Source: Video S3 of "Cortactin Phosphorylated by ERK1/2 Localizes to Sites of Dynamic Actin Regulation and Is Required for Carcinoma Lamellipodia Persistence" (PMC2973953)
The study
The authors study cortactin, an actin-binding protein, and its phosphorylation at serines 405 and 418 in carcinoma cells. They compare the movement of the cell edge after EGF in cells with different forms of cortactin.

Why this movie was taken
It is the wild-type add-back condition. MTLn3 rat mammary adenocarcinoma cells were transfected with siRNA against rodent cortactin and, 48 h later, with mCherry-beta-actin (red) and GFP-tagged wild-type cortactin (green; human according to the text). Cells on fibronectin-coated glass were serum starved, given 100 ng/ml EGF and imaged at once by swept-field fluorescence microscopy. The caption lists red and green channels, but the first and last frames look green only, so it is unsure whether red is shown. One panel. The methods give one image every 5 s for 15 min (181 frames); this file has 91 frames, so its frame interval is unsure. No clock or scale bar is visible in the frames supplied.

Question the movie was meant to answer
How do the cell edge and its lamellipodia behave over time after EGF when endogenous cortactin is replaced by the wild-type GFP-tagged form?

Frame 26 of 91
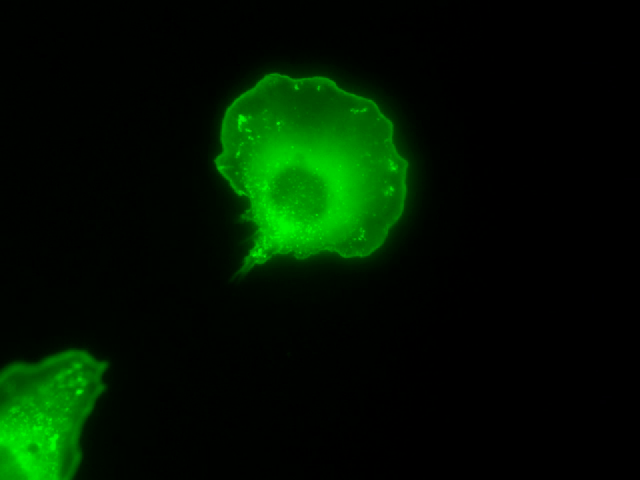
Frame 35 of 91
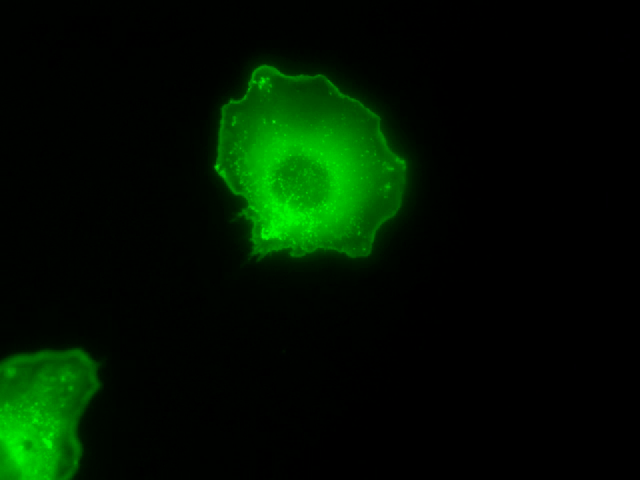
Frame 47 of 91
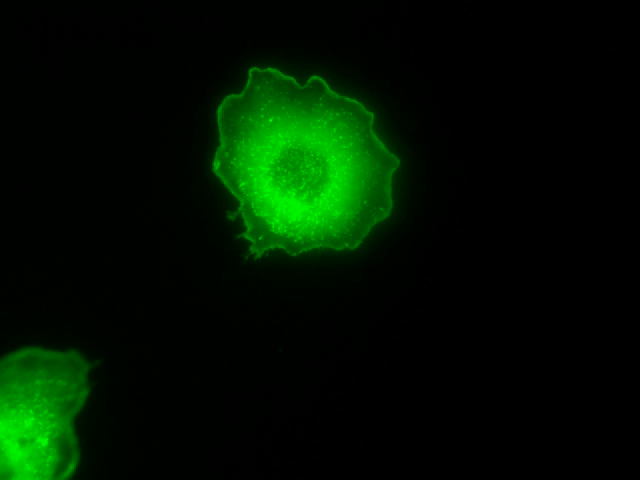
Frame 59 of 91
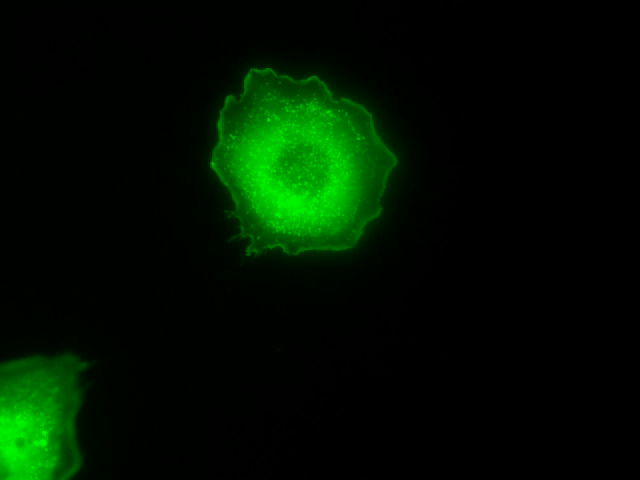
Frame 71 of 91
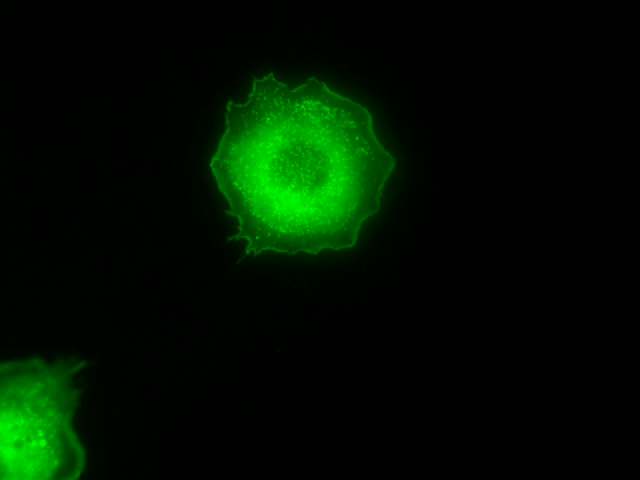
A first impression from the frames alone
Neighbouring edge sectors take turns, one protruding while the next withdraws. Seen: the shoulder falls into a notch in frames 26-35 as the top lobe advances late. It refills in frames 37-47 while notches open in the top edge. It falls back in frames 52-60 as the earlier top notch fills. It partly recovers in frames 73-83 while the top-left lobe collapses into spikes. Both withdraw during part of frames 59-71, so the alternation is imperfect. Inference: adjacent lamellipodia may compete for a limited pool of actin, Arp2/3 or cortactin, or be coupled through membrane tension, so that slow shrinkage hides repeated transfer of protrusion.

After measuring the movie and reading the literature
Adjacent cell-edge sectors mostly move together
In one cancer cell given a growth factor, touching stretches of the upper-left edge moved in opposite directions in only 8 of 66 scored moments, so a few real see-saw episodes do not amount to neighbours regularly taking turns.

What counts against a simple verdict comes first. The tests that would show a cause, namely membrane tension, pool depletion and replicate cells, cannot be run on this movie. And one measurement goes against my reading: early on, edge stretches 40-60 degrees apart do move oppositely.

The movie shows a rat mammary tumour cell carrying GFP-tagged wild-type cortactin. After EGF it spreads a lamellipod, then withdraws it. The first reader proposed that neighbouring sectors take turns, perhaps by competing.

I tracked the outline through all frames. Drift, duplicates and saturation do not explain the changes. Some episodes are real. Between frames 30 and 35 the shoulder retreats while the lobe and top beside it advance, at all three thresholds; the shoulder recovers by 41. A top notch then opens and refills while part of the shoulder retreats, though its opening depends on threshold. Later the account fails: in frames 60-71 all eight sectors withdraw.

Counted over frames 26-90, touching sectors in the named region move oppositely in 8 of 66 scored moments, far fewer than under time-shifting. The three other movies, one cell each, also show few. Edge continuity contributes to that agreement, so this count refutes alternation of touching sectors, not coupling at longer distance.

At 40-60 degrees the region's correlation in frames 26-60 is -0.20 to -0.28, p=0.017 or 0.050 depending on the null. Around the whole perimeter the dip over 26-90 is significant. In the region it is absent over 26-90 (p=0.31), after frame 35, and when the shoulder is left out. It therefore rests largely on one early episode. Mean edge speed varies somewhat less than expected, but not significantly. Injected alternation of 0.3 px per frame would be detected, 0.1 would not, so weak coupling stays open.

Local cycles, with pulling-in around fixed points late on, account for most of what is seen. Rim cortactin rises where the edge advances. Bumps sliding sideways are possible, but only one of three sectors in this cell supports them over the interval, and it is not the named one. These mechanisms are inference.

The paper follows one dominant lamellipod by line kymograph and does not compare sectors. Travelling bulges, synchronous cycles and unequal segments are described elsewhere; tension-based competition is described in neutrophils. What remains is ordinary edge fluctuation with a brief, unreplicated medium-range opposition.

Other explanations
1. Competition through a shared pool or membrane tension, 0.2. For: early opposition at 40-60 deg; rim cortactin dip is slight. Mean-edge-speed variance is 0.65 of expected, p=0.16, and with translation removed 0.53, p=0.07; in S2 translation-removed 0.25, p=0.005. Against: not significant in the named region over 26-90 or once frames 26-35 are dropped; variance ratio 0.97 in 45-90 raw; S4 ratio 3.1, i.e. co-movement. Injection shows 0.2 px/frame alternation between 25-deg sectors gives -0.19 at 24 deg, about the region's null limit, 0.3 gives -0.32; 0.1 is missed. Weak coupling is therefore not excluded. No tension or pool measurement exists.
2. Sideways travel of bumps, 0.3 as contributor; see counts above.
3. Pinning at fixed adhesions or retraction fibres, 0.6 as late contributor: late spikes stay while edge between them withdraws; no adhesion marker.
4. Drift, focus, bleaching or threshold, 0.05 for the main 30-35 episode; the 41-47 top notch is threshold-sensitive.

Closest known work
Nearest: PMC3914813, opened by keyword. It describes lateral waves around spreading cells, synchronized I-state and laterally travelling, splitting bulges (V-state), and models excitable transient lamellipodia. Same kind of edge behaviour; differs in cells and no EGF or cortactin add-back. What is left as new: only that one EGF-treated MTLn3 cell shows a brief medium-range opposition. PMC5923236, opened by keyword: neighbouring edge segments have fluctuating, periodic or accelerating protrusion; different cells. PMC4900667, opened by keyword: tension lets protrusions compete in neutrophils; not measured here. PMC3305346, abstract only: curvature waves in Dictyostelium. Doebereiner 2006 and Machacek and Danuser originals not opened.

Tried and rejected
First outlines of S1 and S2 failed in S2 and were redone. One script failed. Whole-trace detrended position correlations (all positive) discarded because early spreading leaks in. Mean-subtracted and translation-removed correlations are more negative but forced that way, so not used as proof. In a check the per-pair nulls are uncorrected; a check replaces them with a min-over-distance null, still not corrected for the 15 region-and-window combinations. Travelling-bump test: over 26-90, 5 of 11 sectors in four cells pass p<0.05 (one more at 0.050), with mixed speeds and directions, some at the search limit; half-windows often fail. I had first called the right side clear; narrowed. The second, cut-off cell was not measured.

